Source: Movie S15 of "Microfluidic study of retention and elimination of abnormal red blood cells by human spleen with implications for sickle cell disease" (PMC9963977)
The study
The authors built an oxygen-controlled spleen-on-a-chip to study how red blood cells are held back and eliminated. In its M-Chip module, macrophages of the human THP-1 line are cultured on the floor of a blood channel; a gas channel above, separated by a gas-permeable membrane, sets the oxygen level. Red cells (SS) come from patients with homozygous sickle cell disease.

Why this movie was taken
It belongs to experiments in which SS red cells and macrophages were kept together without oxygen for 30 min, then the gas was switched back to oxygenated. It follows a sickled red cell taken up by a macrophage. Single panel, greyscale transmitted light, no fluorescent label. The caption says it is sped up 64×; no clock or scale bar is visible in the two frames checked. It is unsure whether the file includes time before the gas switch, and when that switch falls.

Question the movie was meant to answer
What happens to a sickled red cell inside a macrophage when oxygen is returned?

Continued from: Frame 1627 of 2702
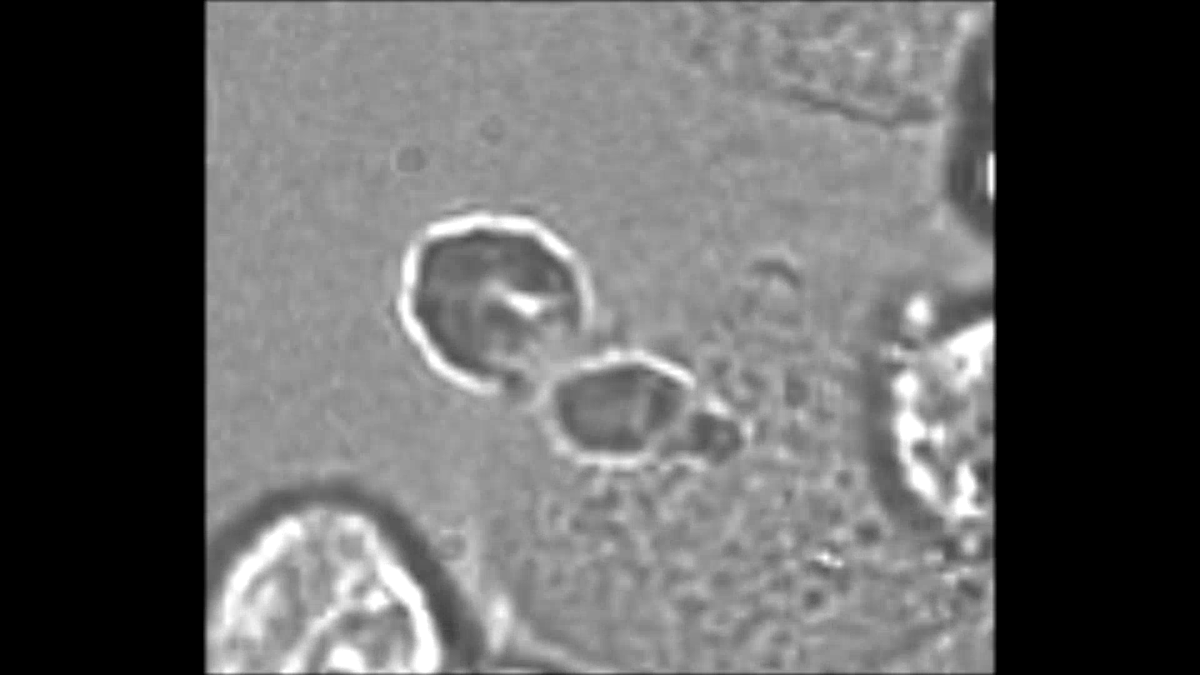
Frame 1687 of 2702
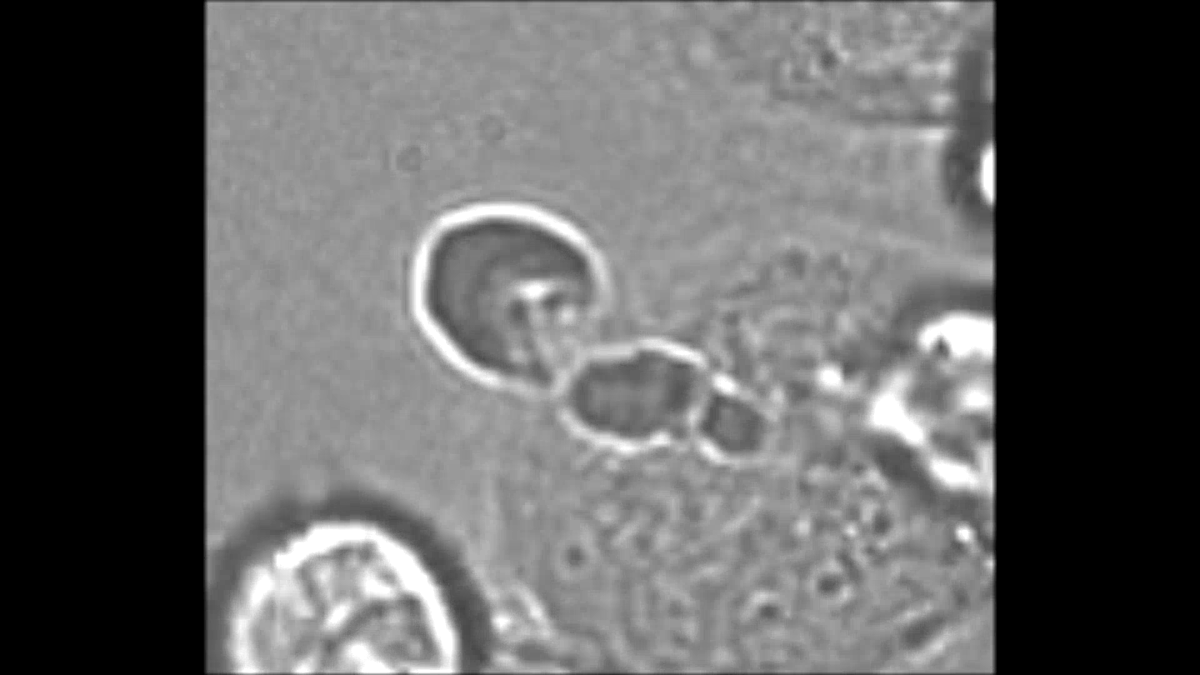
The thick macrophage body, possibly a second cell, is now reaching toward the captured red cell, while the constricted red cell holds its place. The captured cell, the neighbour, the spread macrophage's vesicles and another macrophage all drift together as the field moves, so no pull on the red cell shows. The thick body lags behind this drift and so closes some of the distance, and it pushes a bright process toward the small inner body. The process soon breaks up and shrinks to a bright spot, more like a brief actin ruffle or bleb than a firm hold.

The inner body gains its own rim and keeps a darkness like the main red cell's, favouring haemoglobin-filled red cell over a vesicle, though whether a fine neck still joins them is open. The main cell becomes slightly waisted near its inner third, perhaps the start of another constriction, but it stays dark, so digestion remains unproven.

The neighbour's contact side remains pale and tapered, as if it adheres to the captured cell, and its outer outline is now smooth, consistent with further recovery.

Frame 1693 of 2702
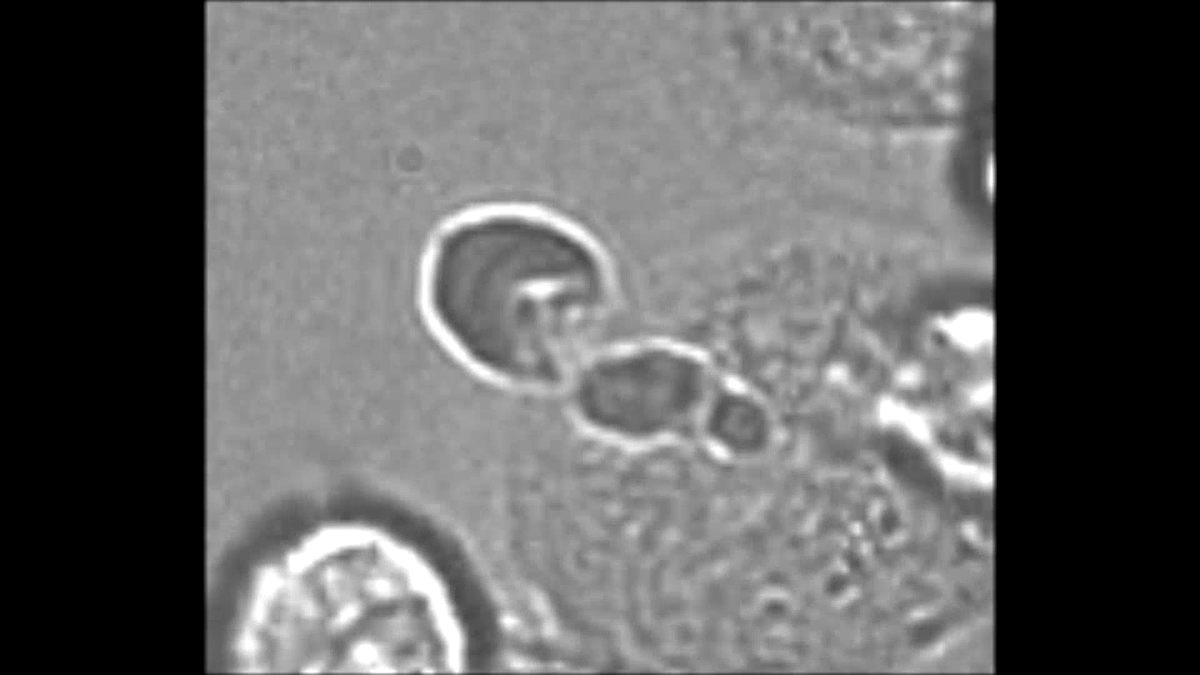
The red cells hold their recovered state over these few frames; the only clear activity is at the edge of the thick macrophage body. There, a bright branch breaks into a separate bright spot while the rest of the margin stays, in keeping with rapid actin-driven ruffling or blebbing, and nothing visibly reaches the small inner body of the red cell.

The captured cell, its inner body, the neighbour, the rounded macrophage and the vesicles all shift together by about the same amount, so this is the field moving rather than a pull.

The captured cell's waist is now less distinct, which weakens the idea of a second constriction. The inner body gains a paler centre, more likely from focus than haemoglobin loss, and both bodies stay dark, without clear digestion.

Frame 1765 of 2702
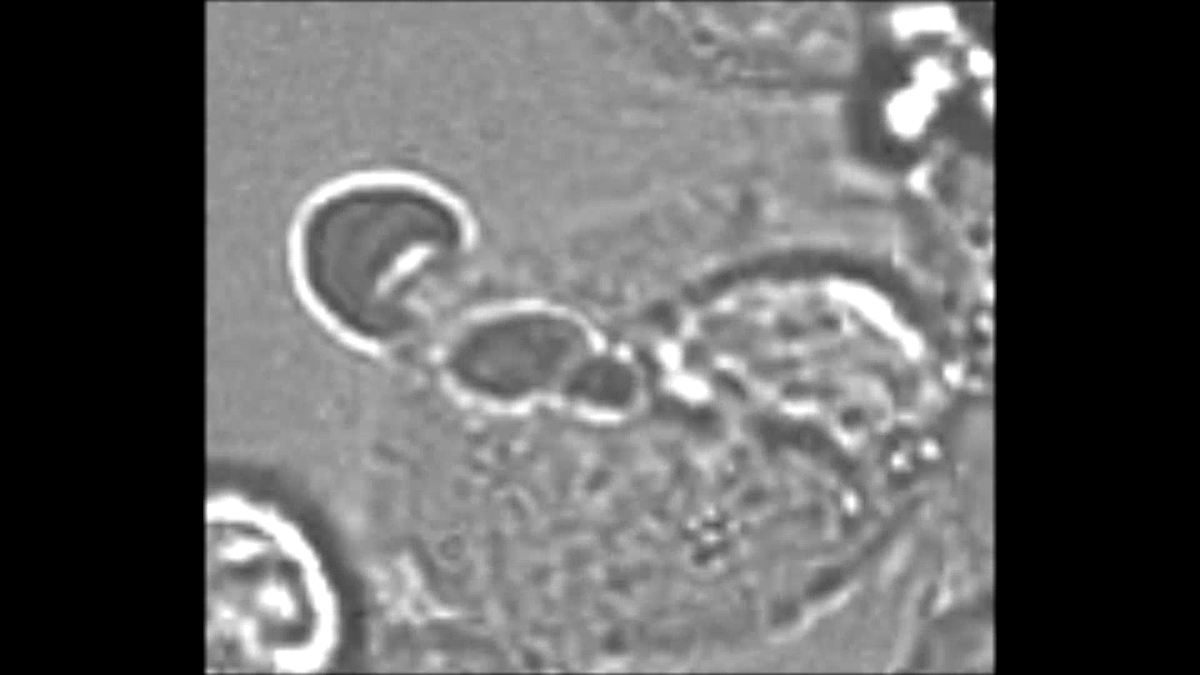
The thick macrophage body is probably extending toward the red cell fragment. After the field is moved early on, its far edge keeps pace with surrounding structures while its near edge advances, and the angular body becomes a broad, smooth dome. Actin-driven protrusion would do this. The bright spot now lies against the fragment, so contact is likely; my earlier reading of it as a brief ruffle or bleb may have been too limited. It could be the advancing edge, but transfer of the fragment or phagosome fusion is not visible.

The main captured cell and its fragment draw closer, the bright gap between them nearly vanishing inside what looks like one shared outline. They may be pressed together in one phagosome or still joined by a neck, so complete pinching off is less certain. Both stay dark, without clear haemoglobin loss.

The neighbour keeps its rounded outer edge, but its dark interior ends at a curved bright border facing the contact. A cupped or stretched membrane fits, and neither renewed sickling nor uptake is evident.

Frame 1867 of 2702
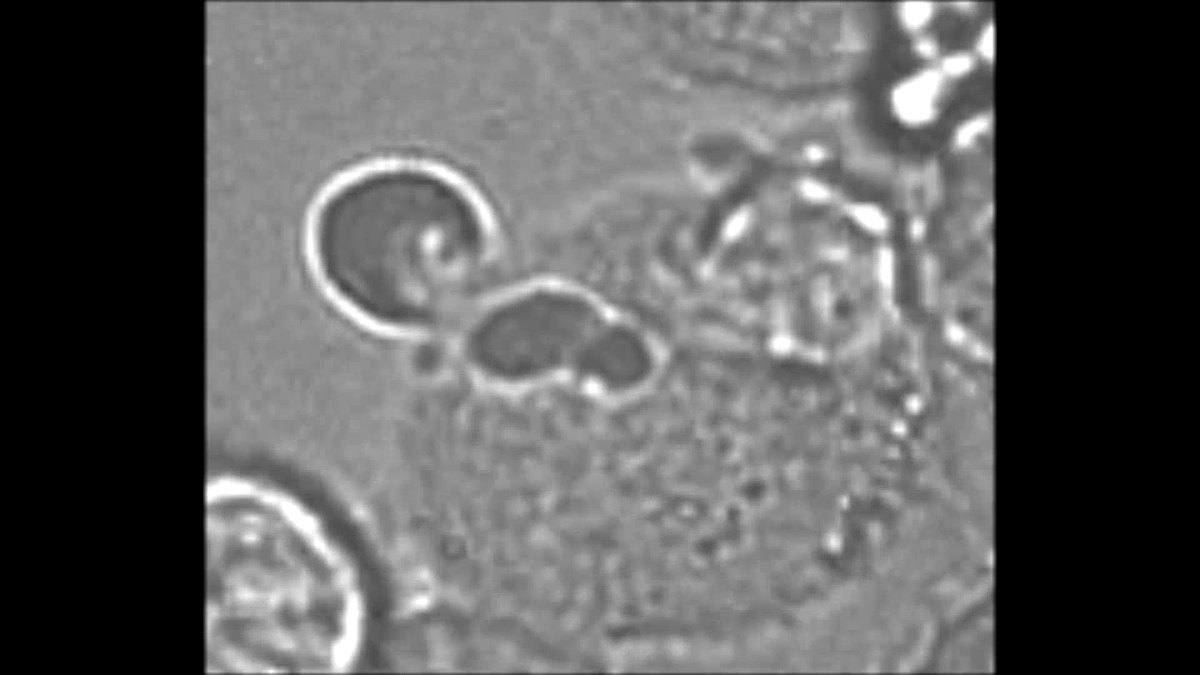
The thick macrophage body probably pulls on the red cell fragment for a while, then draws back without taking it. A bright thread links the two from about frame 1790, and during this contact the fragment is drawn out toward the body and its pale boundary with the main captured cell almost vanishes. When the body's near edge withdraws, the fragment rounds up and the boundary returns. That reversible stretch favours soft contents and an open neck between fragment and main cell, although focus could blur the boundary. No transfer is visible. Meanwhile a small bleb-like bump rises from the body's channel-facing margin and its dome becomes peaked there, as actin and myosin redirecting the protrusion would do. The body's thick rim then thins and breaks up, as if it were flattening into the granular spread macrophage, though whether they are one cell remains open.

The fragment ends pressed against the main captured cell within a shared outline. Both stay dark, so haemoglobin loss is not evident.

The neighbour becomes rounder, its dark interior curling around a smaller pale area. Continued membrane recovery fits, although it remains attached and may be cup-shaped. None of the red cells resickles, consistent with oxygen still being present.

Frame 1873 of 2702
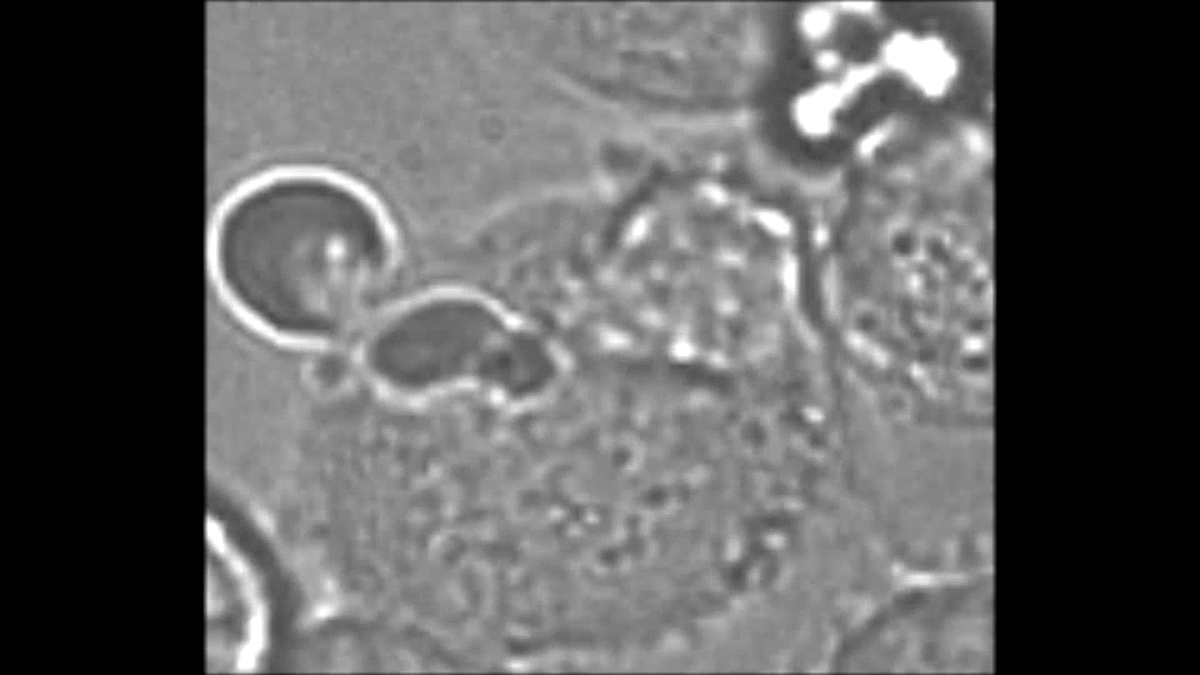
The red cells and macrophages did not visibly change their state over these few frames. The captured red cell, its neighbour, the rounded macrophage and the thick macrophage body all shift together because the field was moved, while one speck stays put, again placing it in the optics.

The captured cell and its fragment still share one outline, indented where they meet, which fits either two bodies pressed into one compartment or a persisting neck. The fragment's interior turns mottled, with a darker spot and a paler junction. This could be an early change in its contents, but macrophage vesicles elsewhere also sharpen, so focus is the likelier cause, and digestion remains unproven. The neighbour stays round and attached, without resickling.

The wider view shows another granular macrophage, rich in dark vesicles, beside the thick body. A narrow cleft separates these two, so they are probably distinct cells, but whether the thick body belongs to the spread macrophage is still open.

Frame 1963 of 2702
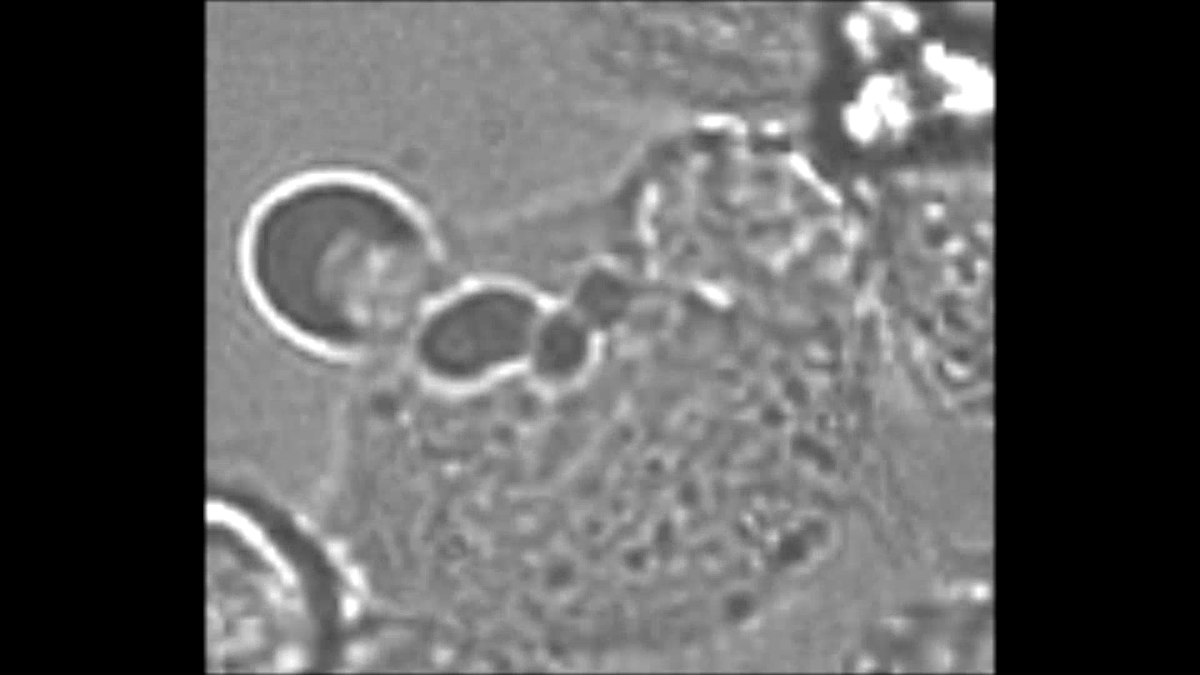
The captured red cell is probably being drawn into a third lobe within the spread macrophage. A pale boundary sharpens between the main body and the middle body while their outline narrows there, favouring constriction, though a fine neck could remain. Early in the interval a dark process appears between the middle body and the thick macrophage body, and by the end it has swollen into a third small, dark body about the size of the middle one. It could be more red cell drawn out by actomyosin pulling, but its fainter rim and weaker contrast leave a macrophage vesicle or protrusion possible. The two darker bodies show no clear haemoglobin loss.

The formerly jagged neighbour's pale region widens toward the contact, leaving its haemoglobin as a dark crescent. Adhesion stretching a thin or cupped membrane fits, so the earlier narrowing of this area was not steady recovery. It does not resickle.

The thick body's lower rim fades into the spread macrophage, and its cleft with the granular neighbour closes; pressing or overlap could explain this without fusion.

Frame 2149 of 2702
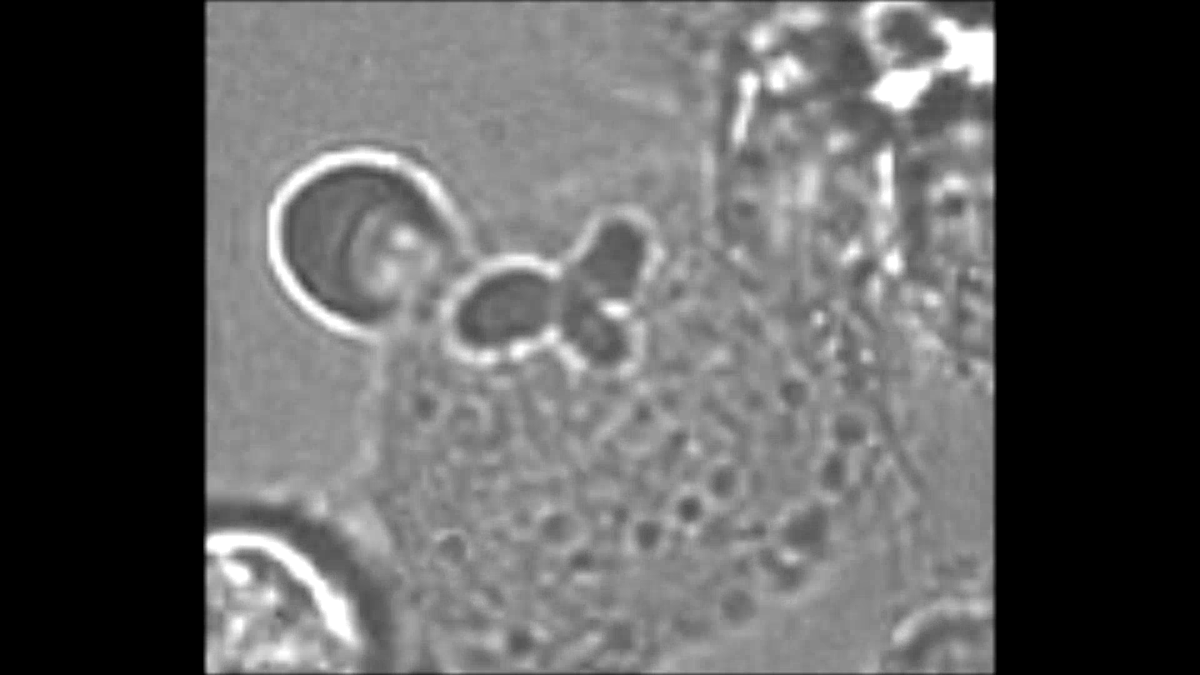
The spread macrophage's captured red cell now most likely exists as three connected lobes, and its reshaping has progressed without obvious loss of haemoglobin. The third body quickly rounds up and gains a rim, briefly becomes bent or two-lobed, looks separated by a pale gap for a time, then lengthens, rejoins the others and ends as dark as the main body. All three meet at one junction, like a trefoil. The third body grows by about half while the main body shrinks by roughly a quarter, as if contents had been squeezed across, although focus and tilt could alter both. Actomyosin constriction around a softened, unsickled cell could produce this, as could budding of a damaged membrane; the temporary gap leaves the continuity of the necks unproven.

The thick macrophage body withdraws and reshapes while the third body stays with the red cell, weakening my earlier alternative of a macrophage protrusion. The middle body turns and gains a paler streak, which may be a fold or early content change; digestion remains unproven.

The neighbour keeps its rounded outline and dark crescent, with no resickling. Round vesicles deep in the spread macrophage look more distinct, but none visibly fuses with the lobes.

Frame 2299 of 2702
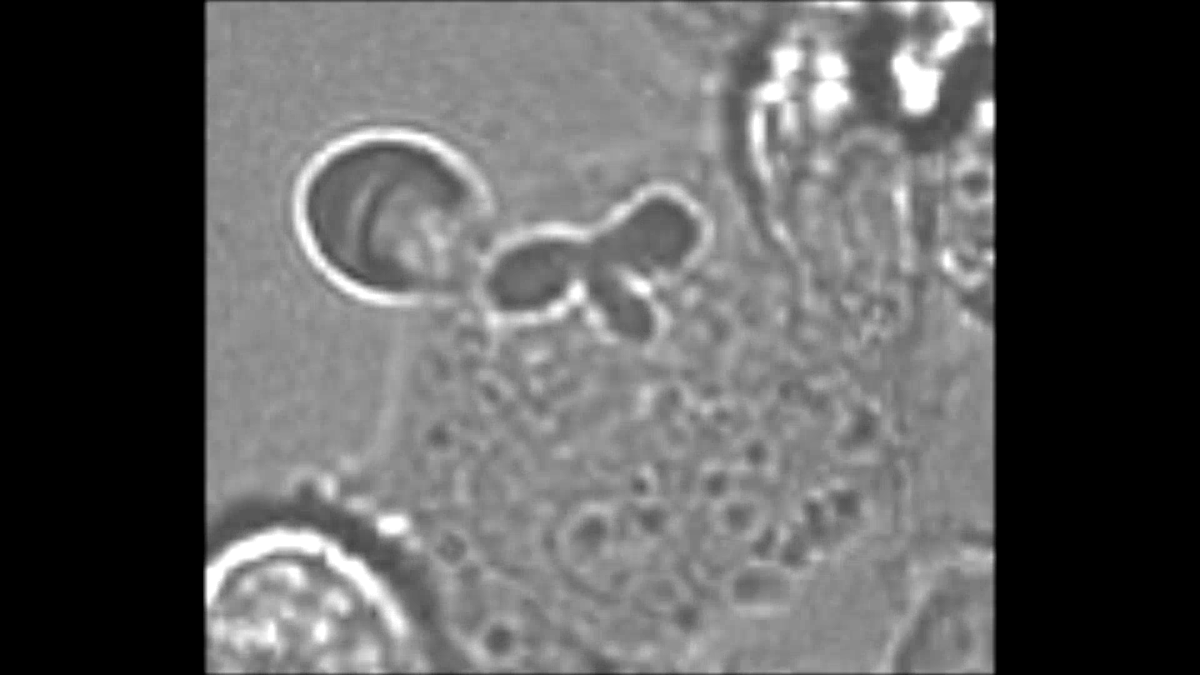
The captured red cell now looks like one deformable cell that the spread macrophage is kneading, because its three lobes appear to trade contents. First the lobe nearest the thick macrophage body shrinks to a small knob while the middle lobe swells and lengthens. The pattern then reverses within about 50 frames: the knob roughly doubles in area and becomes the broad lobe, the middle one thins to a finger, and the main lobe narrows slightly. By the end dark haemoglobin runs without a visible gap from the main lobe into the broad one. Shifting actomyosin squeezing probably drives this flow, which polymer-stiffened haemoglobin S would resist, so the contents are probably fluid. Tilting could alter apparent sizes too.

Open necks therefore probably persist, and separate fragments are unlikely. All lobes stay dark, so neither lysis nor digestion is evident.

The thick macrophage body reshapes its near edge into a curved, tapering rim without touching the lobes. The neighbour keeps its folded dark crescent, attached and not resickling.

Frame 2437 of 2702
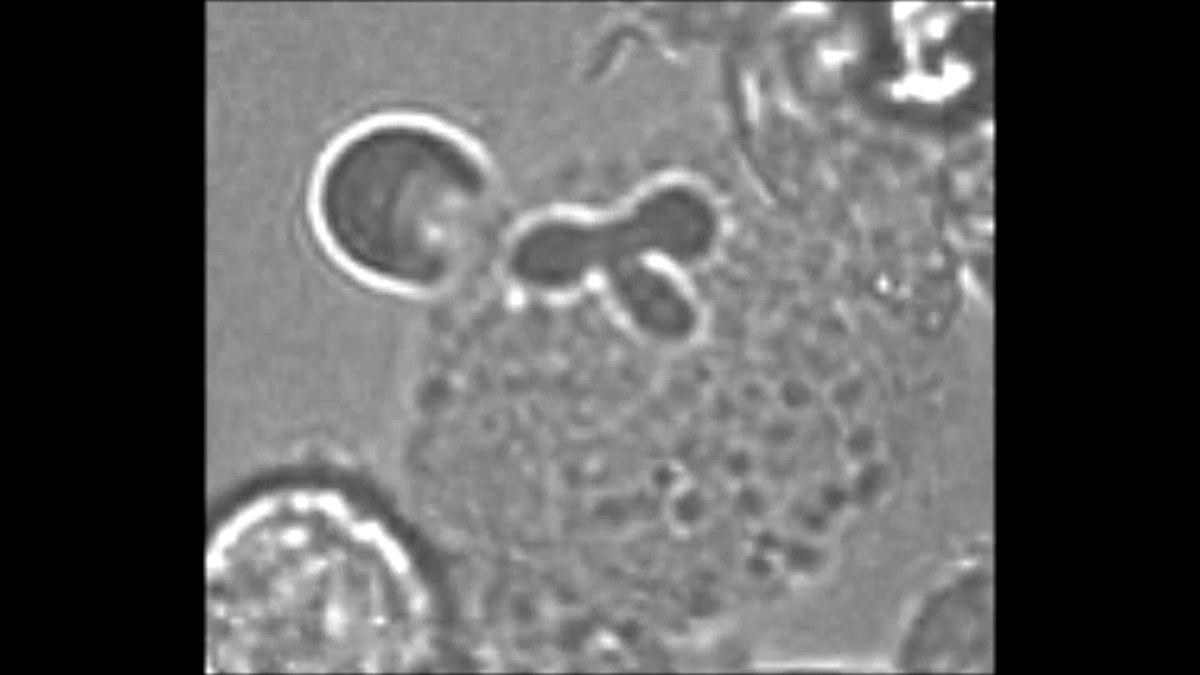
The spread macrophage is still kneading its captured red cell, and the refilling of a lobe strengthens the view that this is one fluid-filled cell. The finger-like middle lobe lengthens early, then gradually widens into an oval while the main lobe shrinks slightly; dark haemoglobin continues to bridge the other two lobes, now joined like a dumbbell. Actomyosin squeezing could shift contents between them, although turning may also expose more of the middle lobe. Its slightly paler centre is as likely thickness or focus as haemoglobin loss. The lobes stay dark and sharply bounded, so neither lysis nor digestion is visible.

The formerly jagged neighbour keeps its internal fold, which only weakens and sharpens with focus, and its dark crescent stays an open C around the pale contact side. A cupped membrane fits this best. It is neither engulfed nor resickling.

The thick macrophage body's curved near edge thins and recedes into granular cytoplasm, while a thin, bent process appears on its channel-facing margin, probably an actin-driven ruffle. It makes no visible move on the red cell here.

